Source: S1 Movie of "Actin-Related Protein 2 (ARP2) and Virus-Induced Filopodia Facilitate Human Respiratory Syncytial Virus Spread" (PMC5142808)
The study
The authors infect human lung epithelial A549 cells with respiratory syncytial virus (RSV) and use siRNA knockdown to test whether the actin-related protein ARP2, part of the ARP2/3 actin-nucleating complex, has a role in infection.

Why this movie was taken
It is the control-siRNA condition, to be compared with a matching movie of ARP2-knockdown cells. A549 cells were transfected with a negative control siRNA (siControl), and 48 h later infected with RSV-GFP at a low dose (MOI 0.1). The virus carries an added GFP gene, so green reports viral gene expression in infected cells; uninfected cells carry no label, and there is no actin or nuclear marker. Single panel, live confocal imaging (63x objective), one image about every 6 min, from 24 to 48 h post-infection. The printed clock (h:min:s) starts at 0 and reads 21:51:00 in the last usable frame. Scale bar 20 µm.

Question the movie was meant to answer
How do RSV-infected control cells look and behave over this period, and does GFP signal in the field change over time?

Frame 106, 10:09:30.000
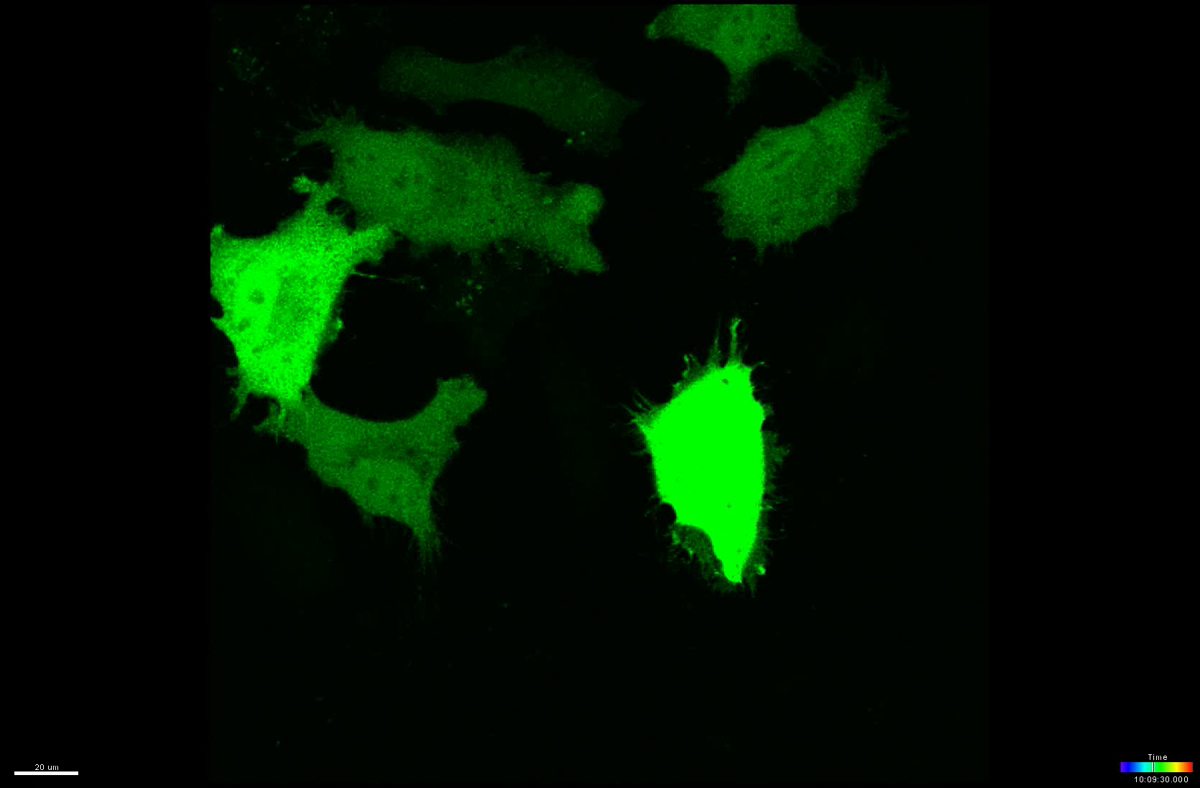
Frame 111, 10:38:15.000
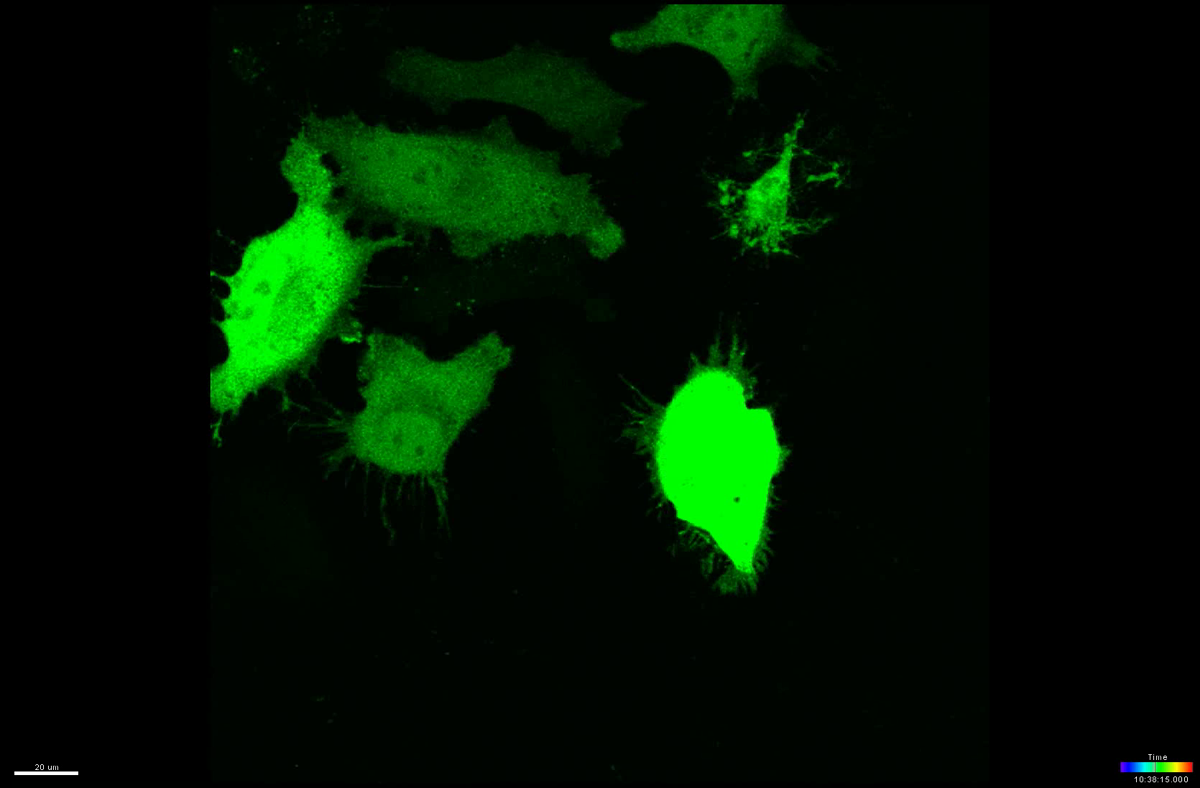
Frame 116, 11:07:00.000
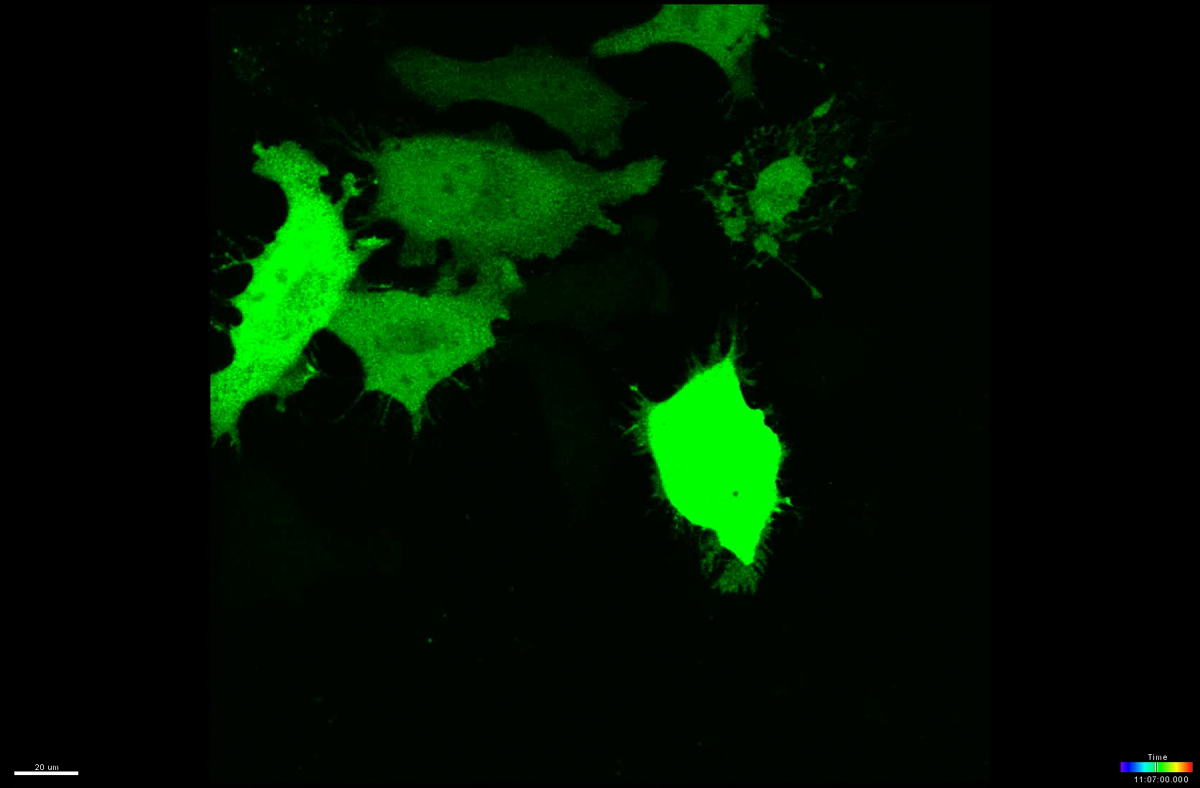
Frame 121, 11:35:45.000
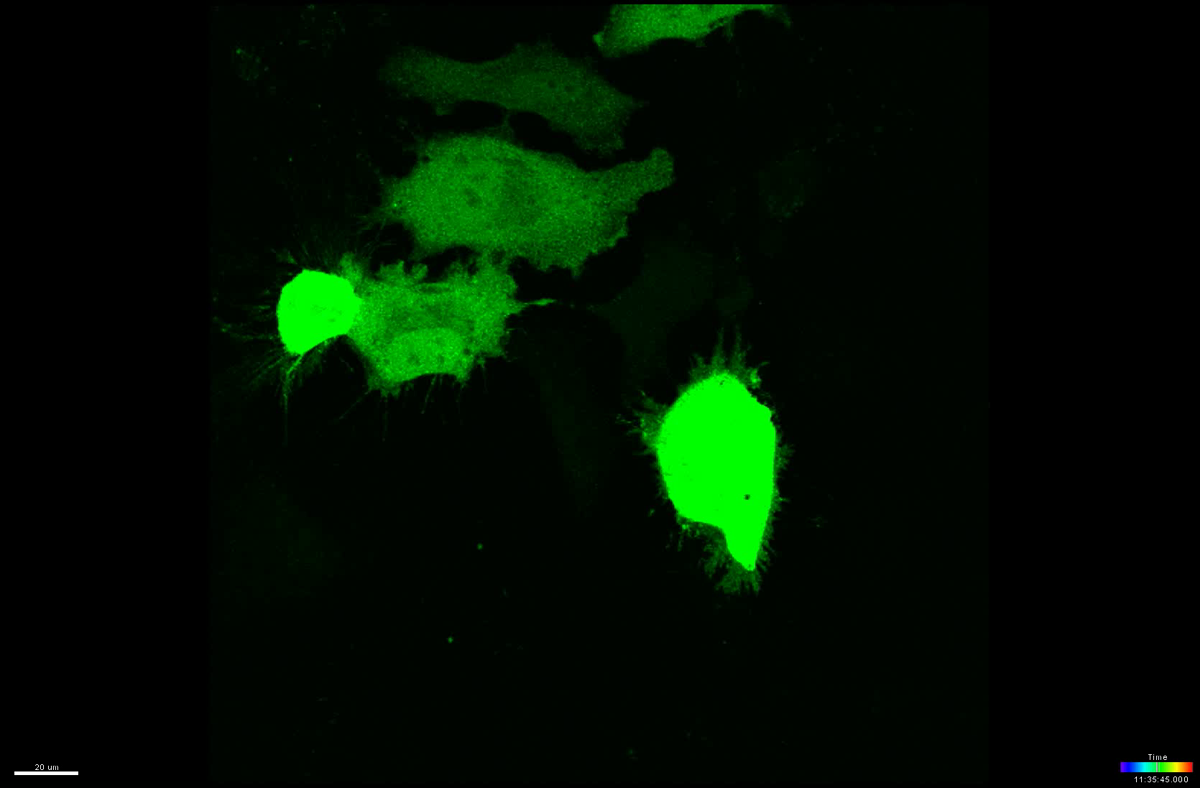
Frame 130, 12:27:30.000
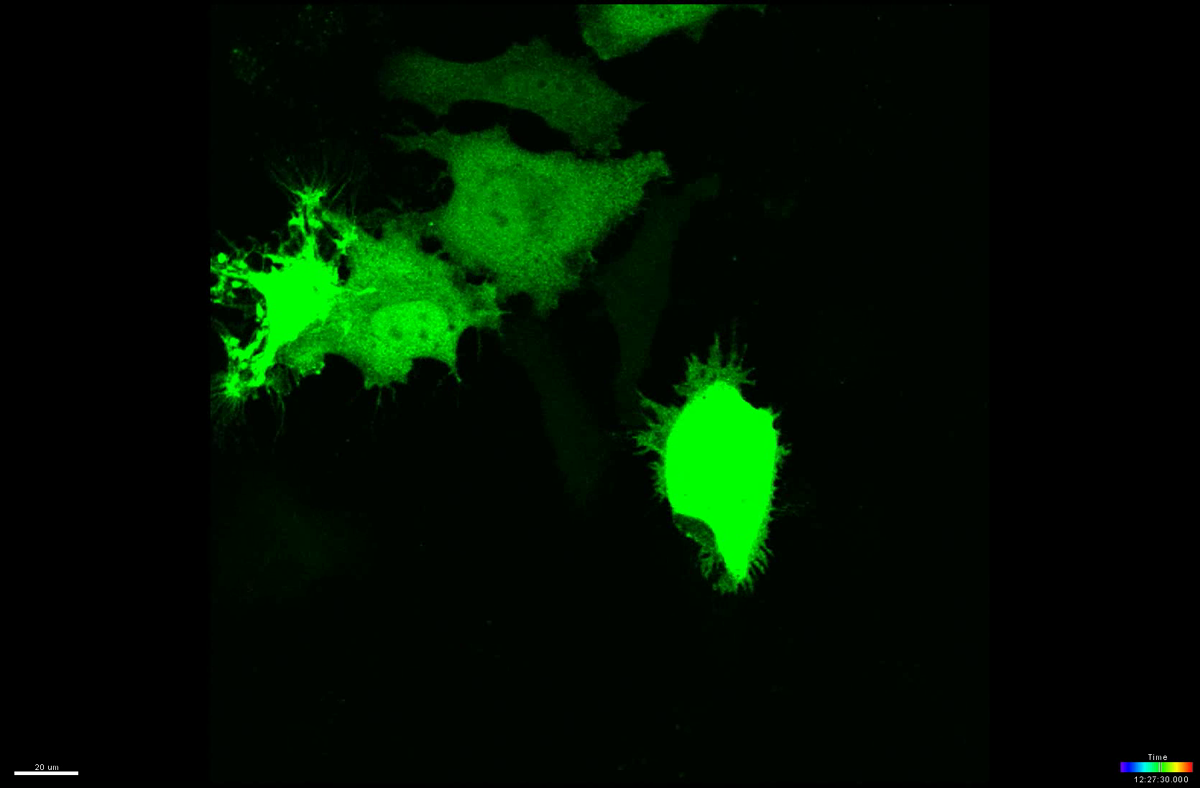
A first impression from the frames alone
Apparently separate fragments of one dying cell lose GFP together. By frame 117 the beaded branches have become scattered, rounded bodies around a two-lobed core. By frame 121 the core and bodies have almost all faded, largely in place. Rupture of one membrane would empty only one compartment, so a shared fade needs a shared cause. Options are fine connections below resolution, a common energy or ion failure that permeabilises all fragments at the same stage, GFP quenching by a pH fall, or a focus shift. The notes call this membrane failure but do not explain the synchrony between fragments. If the fragments really are sealed and separate, an inherited death clock would be an interesting inference.

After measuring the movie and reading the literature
Dying infected cell's fragments leak their contents together
When this virus-infected cell died, its body and many small pieces lost their fluorescent protein over the same half hour, most simply because one leakage event hit a cell that was only just breaking up; whether the pieces were already sealed apart was not tested.

The tests that would decide this question, a membrane-integrity dye, bleaching of one body and fast z-stacks, cannot be run on this movie. What follows is timing and shape only.

An RSV-infected A549 cell rounds up, throws out beaded branches, breaks into round bodies and empties of GFP. The shared fade is real. Thirty tracked bodies reached half of their frame-117 GFP at frame 118.6 +/- 0.4, the core at 118.1. A second measurement in 26 territories agreed: 23 had fallen by frame 118 and 25 were below 15% at frame 121. Nearby live cells did not dim, so bleaching and scaling are poor explanations; a focus change is unlikely, because in one cell of a sister movie a red actin remnant stays in place after the green has gone.

Was each body sealed before it leaked? At frame 116 the branches are still a mesh. At 117 they are separate-looking bodies and total GFP has dropped 28%. The economical reading is one membrane failure striking a cell as it breaks up, with pieces draining in parallel. Fine threads could also remain.

Several results cut against that reading. Between frames 116 and 117 only 14 of 26 body territories lost GFP and 7 gained it, perhaps from collapsing tubes. Two bodies lagged the core. In the ninth cell beads looked separate two to three frames before the main loss, and in the S5 cell one frame before. Separately sealed bodies failing nearly together are therefore not excluded.

The count limits any general rule. Of nine deaths in this movie seven could be scored: four emptied together without a seen exception, one of these by eye only. Three had exceptions: a lobe that emptied a frame early, a bleb that emptied over about half an hour while its core stayed saturated, and a bead that kept its GFP for at least an hour. Three cells in two of three other movies also emptied together. An inherited clock governing all pieces is not supported; the mechanism is untested.

The paper uses the movie for motility and spread and mentions only cytopathic effect; Figs 7, 8 and S3 show filopodia. The nearest known result is NINJ1-dependent rupture of isolated apoptotic bodies, with beaded fragmentation and efflux in secondary necrosis also published. What remains new is an unmarked, six-minute-sampled example of parent and pieces leaking in parallel.

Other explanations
1. Bodies still joined by unresolved threads and draining through the core: 0.17. For: mesh one frame earlier. Against: bodies round individually, some lag. Needs bleaching; not testable here.
2. Truly sealed bodies that permeabilise close together because of a shared energy/ion failure or inherited programme: 0.12. For: beads looked separate before loss in the ninth cell and S5; shared fade in 4 of 7 scorable deaths. Against: 3 of 7 had a piece that failed alone or persisted.
3. Focus shift: 0.02. Against: outlines keep position and neighbours keep intensity; in one S5 cell a red actin remnant stays in place after green is gone; fixed puncta stay visible in S2. No z-stack.
4. GFP quenching by a pH fall: 0.03. Not tested; medium had 25 mM HEPES.
5. Bleaching or display scaling: 0.01; neighbours do not dim.

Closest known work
Nearest, PMC12401683 (opened): apoptotic bodies themselves undergo NINJ1-dependent plasma-membrane rupture and release contents including virus. Same: bodies can lyse like the parent. Differs: isolated macrophage bodies, hours scale, no parent-versus-body timing in a live cell.
PMC4490561 (opened): beaded protrusions containing untargeted GFP fragment into apoptotic bodies in monocytes; reported absent in the epithelial lines tested; no joint lysis described in passages read.
PMC8720079 (opened): near-complete dextran efflux in apoptosis-driven secondary necrosis, population assay in L929 cells.
PMC6288192 (opened): order of blebbing, disassembly and secondary necrosis; GSDME not required there.
Abstracts only: PMC5216131 (GSDME secondary necrosis, including VSV), PMC7552060 and PMC12698537 (RSV death).
Left as new: only a time-resolved, label-limited example of parent and pieces emptying in parallel in RSV-infected A549 cells.

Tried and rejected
Half-time versus body area: Spearman -0.44, p 0.014, n=30, opposite to simple surface/volume leakage; not relied on because the 5-px window, swelling and blur bias small bodies. The 15%-time correlations returned nan because two tracked bodies never reached 15%; these tracks ended near residual puncta or noise and the correlations were not repeated. Territory test of whether all bodies were losing GFP by f117: mixed, 14 of 26 down, 7 up, 5 within 10%. Cells at f95-105 and f121-136 rejected as timing evidence because neighbours overlap them. One ninth-cell dot track jumped between objects and was discarded. S5 green sums include a neighbour moving in, so only the images are used. Literature searches on joint lysis of parent and bodies gave no direct match.

